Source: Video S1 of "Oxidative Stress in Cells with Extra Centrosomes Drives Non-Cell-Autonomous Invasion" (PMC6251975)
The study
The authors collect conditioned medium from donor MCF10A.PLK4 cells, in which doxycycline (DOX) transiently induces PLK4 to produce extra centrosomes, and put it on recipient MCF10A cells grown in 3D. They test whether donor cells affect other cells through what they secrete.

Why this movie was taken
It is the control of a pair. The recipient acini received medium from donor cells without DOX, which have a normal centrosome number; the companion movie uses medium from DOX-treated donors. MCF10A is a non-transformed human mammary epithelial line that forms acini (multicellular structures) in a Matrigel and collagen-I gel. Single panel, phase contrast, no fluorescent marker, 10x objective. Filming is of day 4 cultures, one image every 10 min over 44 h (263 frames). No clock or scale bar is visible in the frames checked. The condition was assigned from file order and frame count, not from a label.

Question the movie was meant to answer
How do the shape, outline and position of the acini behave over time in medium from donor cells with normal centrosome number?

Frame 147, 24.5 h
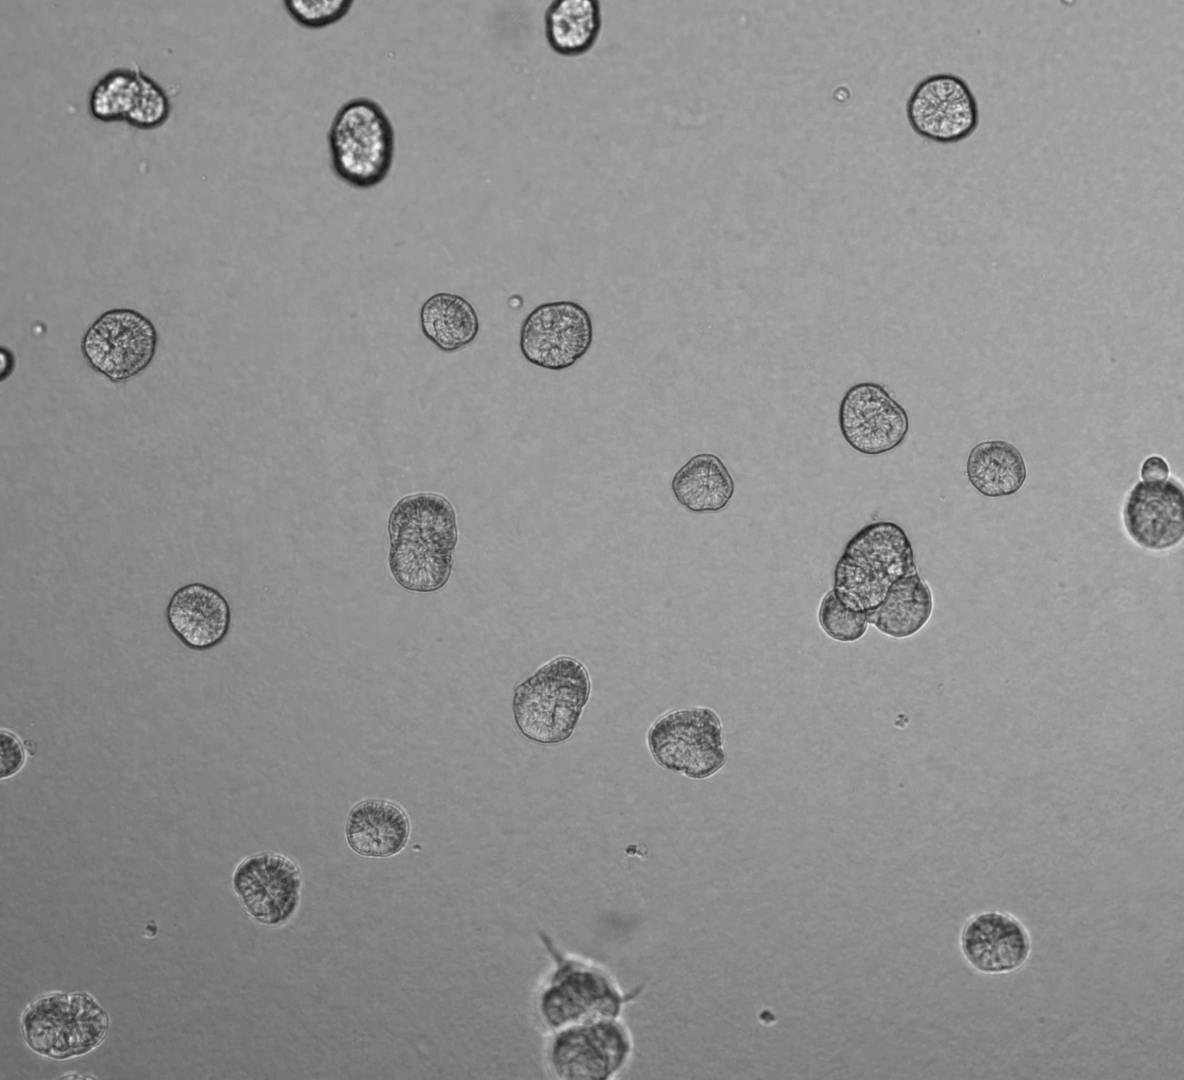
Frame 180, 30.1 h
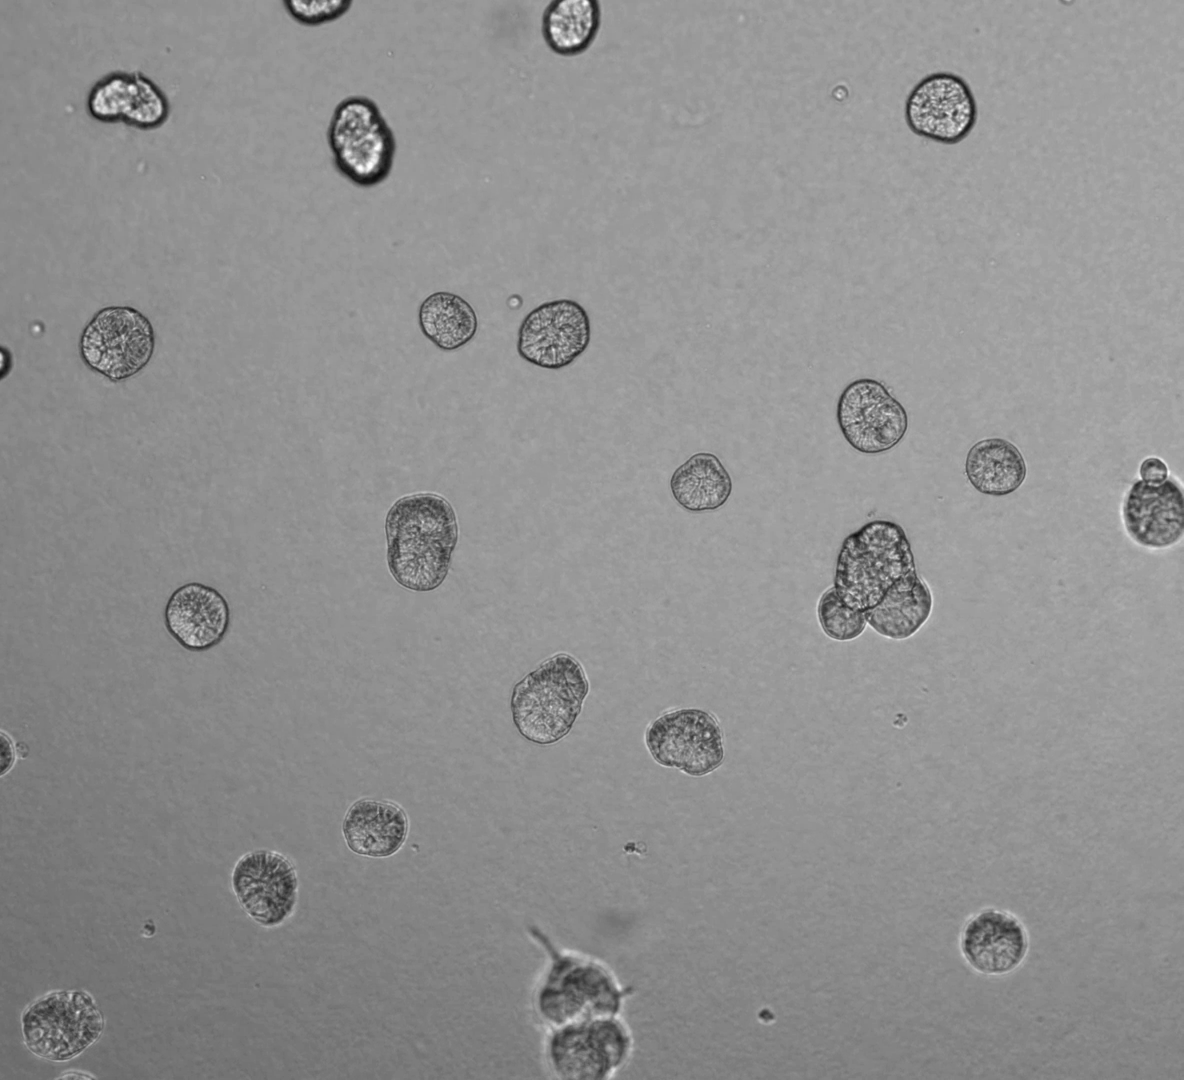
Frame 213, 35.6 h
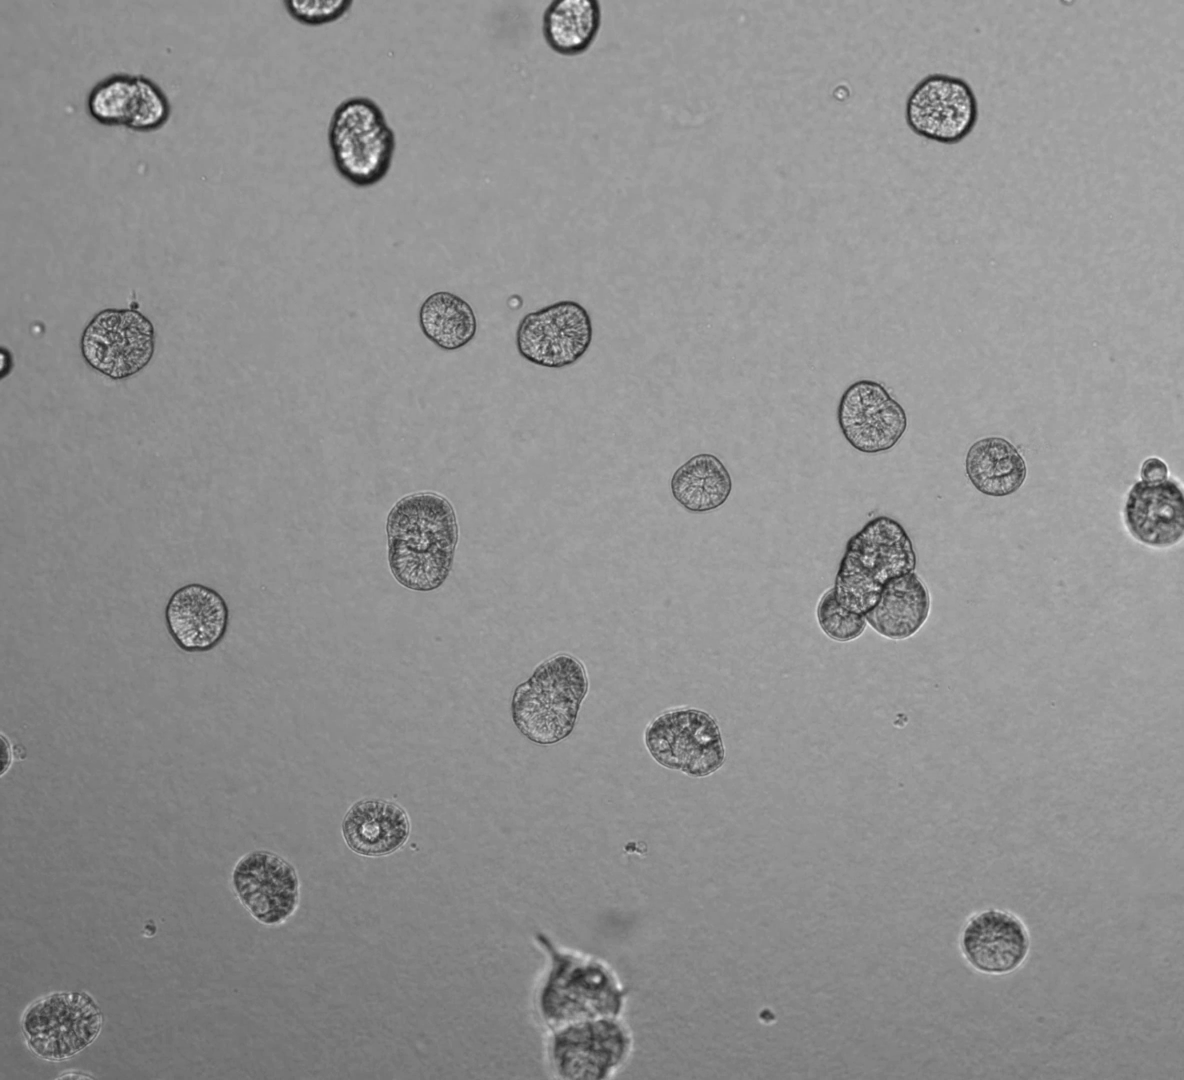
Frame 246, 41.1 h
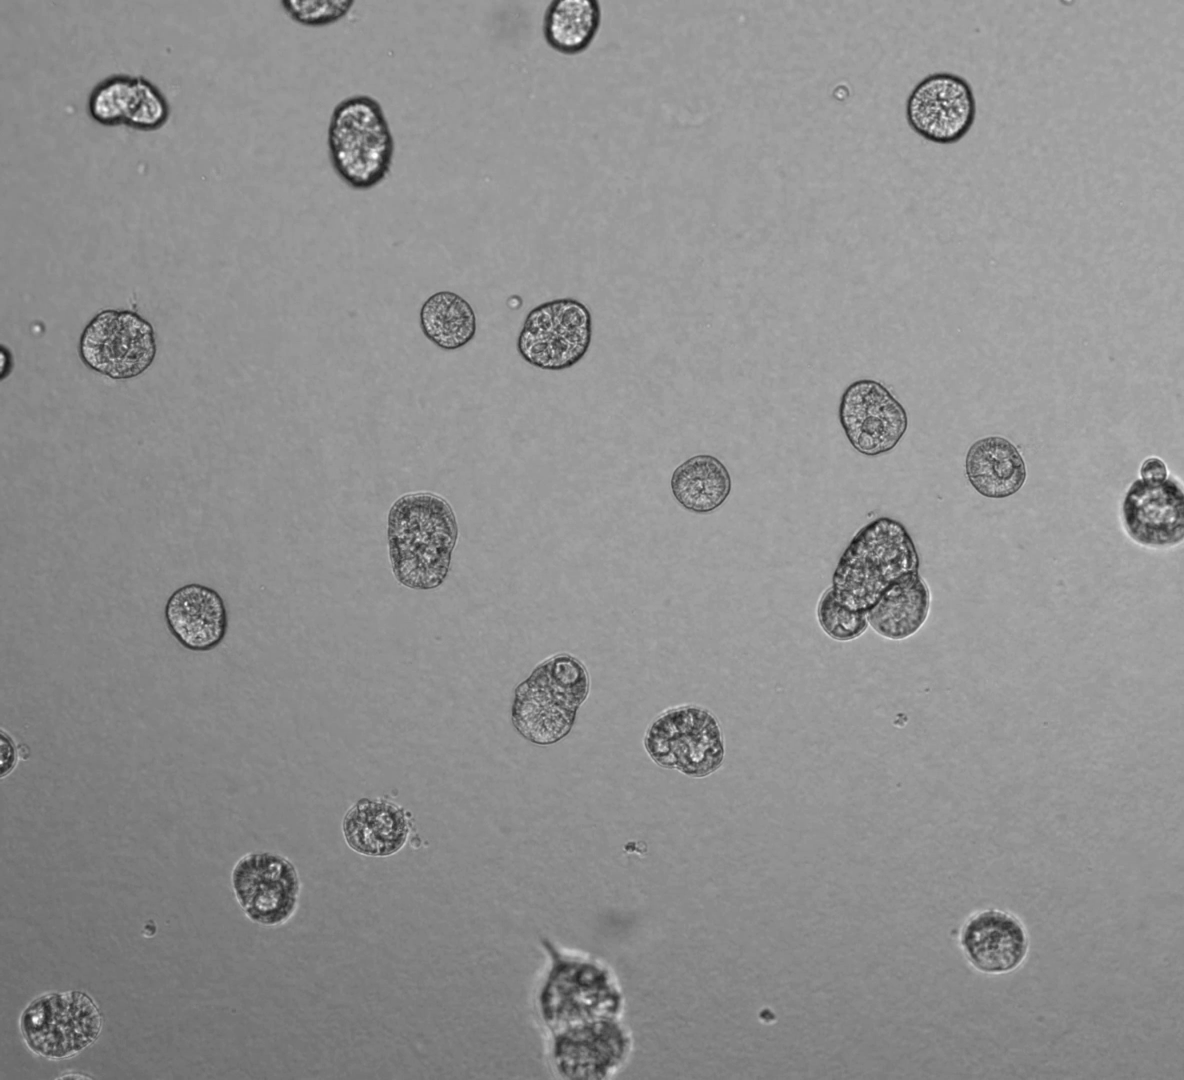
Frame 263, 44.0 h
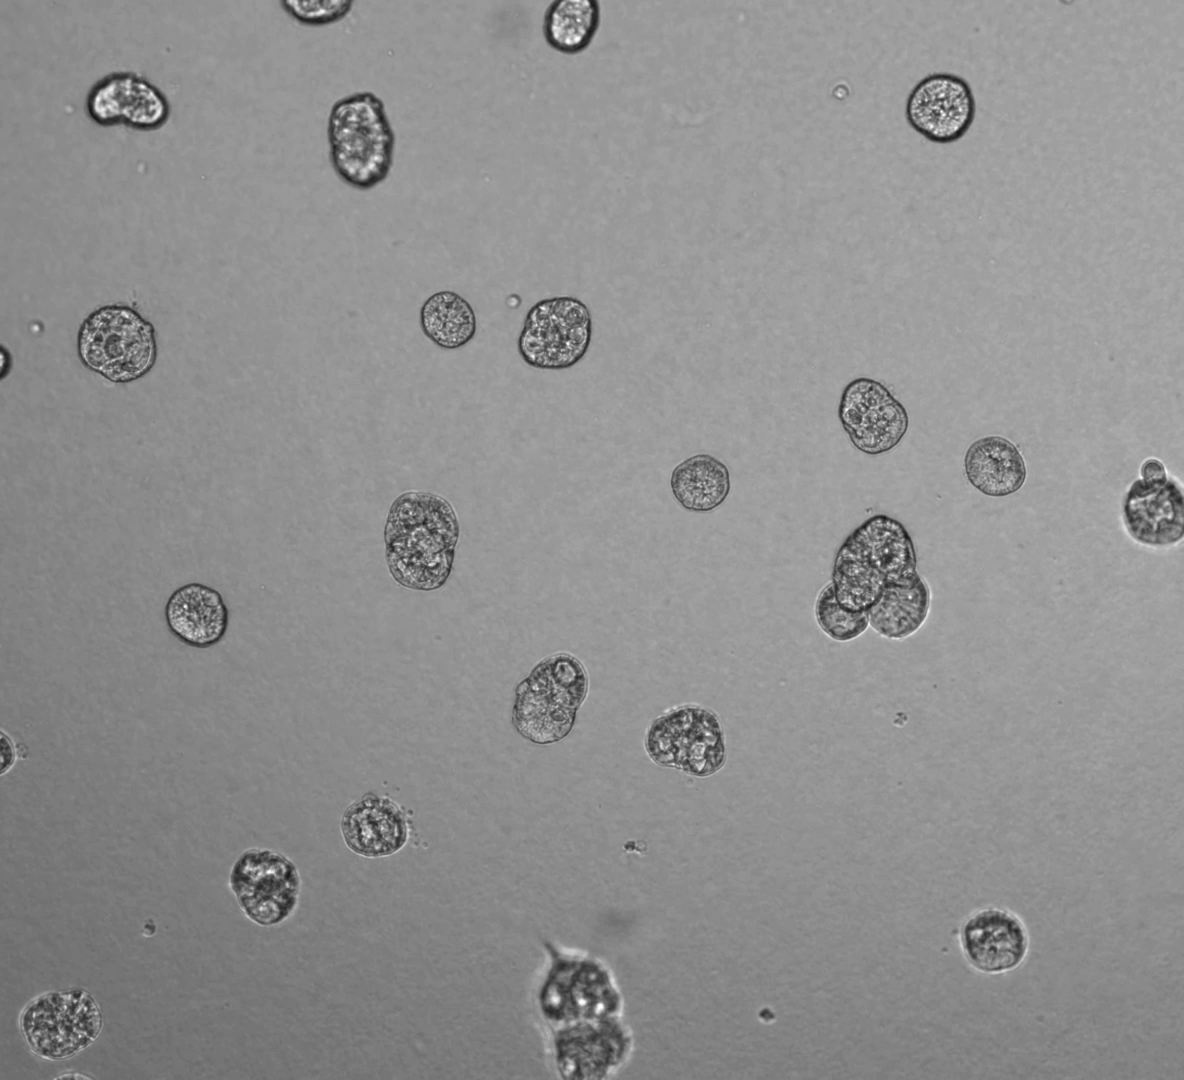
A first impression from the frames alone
Late spread of round compartments through many acini, roughly from the lower to the upper field. Seen: after about 33 h of mostly fine texture, round bodies appear in lower-field acini at about 33-34 h, then coarse, ring-filled texture reaches the upper-central acinus by about 40 h and the mid-left and long acini by about 41 h. Separate acini changing within hours suggests a shared trigger. Inference: medium exhaustion or acidification, osmotic change, light stress, a vacuolation programme such as macropinocytosis or engulfment, or a developmental onset of hollowing could each do this. The background does not predict it, and the lower-to-upper order could be a real gradient or a depth effect.

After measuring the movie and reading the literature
Late round compartments appear inside some control acini
Late in a 44-hour film, roughly half of the small balls of breast cells develop a coarser, rounded internal texture at scattered times and with no demonstrable sweep across the field; early hollowing or reaction to ageing medium could explain it, and the film cannot decide.

What cannot be settled comes first. The film has no marker, no z-stack and one focal plane, so the nature and cause of the compartments are untested. No order from lower to upper field was found, and the change did not clearly repeat in the one other film long enough to show it.

MCF10A cells in gel form compact balls that later hollow out. This control film starts at day 4. In its last quarter, round or ring-like bodies appear inside about 10 of 18 acini by eye, while outlines stay intact. By measurement, internal texture rises at least 1.4-fold in 7 of 17; the other ten change little, though the measure misses two visible cases, 7 and 11.

Timing is late but loosely so. The steepest rise falls at 32-42 h in 9 of 17 acini in the medium texture band and 13 of 17 in the fine band, yet only 7 of 17 in the coarse band and in the medium-to-fine ratio, where clustering is not significant. Bodies were already visible at about 27 h in acinus 11 and 30 h in 14. Debris sharpness, drift and compression do not explain the change.

Onset does not follow height at any of five thresholds (all p>0.27), and the three lowest strong responders were not first. Lower acini tend to change more, but height is bound up with optical appearance (rho -0.81). A spoke-pattern index fell in 5 of 7 strong responders and 5 of 10 others, so general spoke loss is not supported; it is clear in 10, 11, 18 and 27.

Early hollowing is the best single account, about 40%. The paper's fixed normal acini are filled at about day 4, acinus 7 gains a dark centre, and specks gather outside 25. Against it, a study of the same line finds apoptosis not fully initiated at day 6, and several acini hold many peripheral compartments. Stress from ageing medium or light is nearly as likely (35%). Rotation into focus and cell rounding remain possible.

In the +DOX film 4 of 8 acini coarsen gradually without clear round bodies; the 20x films end at 24 h. The paper uses these films for invasion; in the text and figures opened it neither describes nor plots this change. What is left as new is a marker-free time course of a probably ordinary event. Nuclear, caspase and membrane markers with z-stacks, and medium refreshed at 30 h, would decide.

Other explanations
1. Culture stress (ageing medium, pH, osmotic change, light) with vacuolation or cell death, ~35%. For: loosely clustered timing, specks outside 25, no described medium change during filming in passages read, film 44 h against 20 h in Methods. Against: uneven responders; weak in the equally long +DOX film; motion continues. No test possible without refreshed or dark fields.
2. Rotation or shift bringing existing structures into the focal plane, ~12%. For: internal motion in 18, 10, 11; optical appearance varies with y; earlier bodies in 11 and 14. Against: stable debris sharpness. Decisive z-stack absent.
3. Mitotic rounding or cell-in-cell engulfment, ~10%. For: apparently cell-sized (no scale bar in the movie), transient in 27 and 25. Against: ring in 10 lasts frames 233-259 (over 4 h).
4. Lower-to-upper diffusing trigger, ~2%: no negative correlation at any of five thresholds.
5. Compression or stage artefact, ~1%.

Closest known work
NEAREST OPENED: PMC1910610. Same line in Matrigel: control acini are hollow at day 12 with cleaved-caspase-3 cells at the luminal region; apoptosis not fully initiated at day 6. Differs: fixed and stained at set days, no live phase imaging of interiors in passages read, Matrigel only. It supports the process but places it later than this film.
PMC4493126 (opened): MCF10A in mixed Matrigel/collagen I form monolayered spheres around a central lumen; endpoint sections, no onset times.
PMC8748891 (opened): automated live imaging of MCF10A organoids in wells; shape and area, possible hollowing.
PMC3689819 (opened, a check, only the reference list returned; abstract): lumen needs apoptotic clearance; cites Debnath 2002.
Abstract only: PMC7948989 (macropinocytic vacuoles), PMC3409234 (engulfment), PMC3972096 (real-time matrix interactions).
LEFT AS NEW: only the marker-free time course of uneven late internal change in one field.

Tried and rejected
Against my reading or null: coarse-band and ratio clustering p=0.12; spoke-loss test p=0.31; size rho -0.13; no vertical or horizontal onset order. Skew/contrast signs could not separate fluid spaces from dense cells. First segmentation gave no output. In mmc7 the tracker merged a touching pair and crashed on the tenth acinus, so eight values are used. Drift, refocus and keyframes rejected as causes.

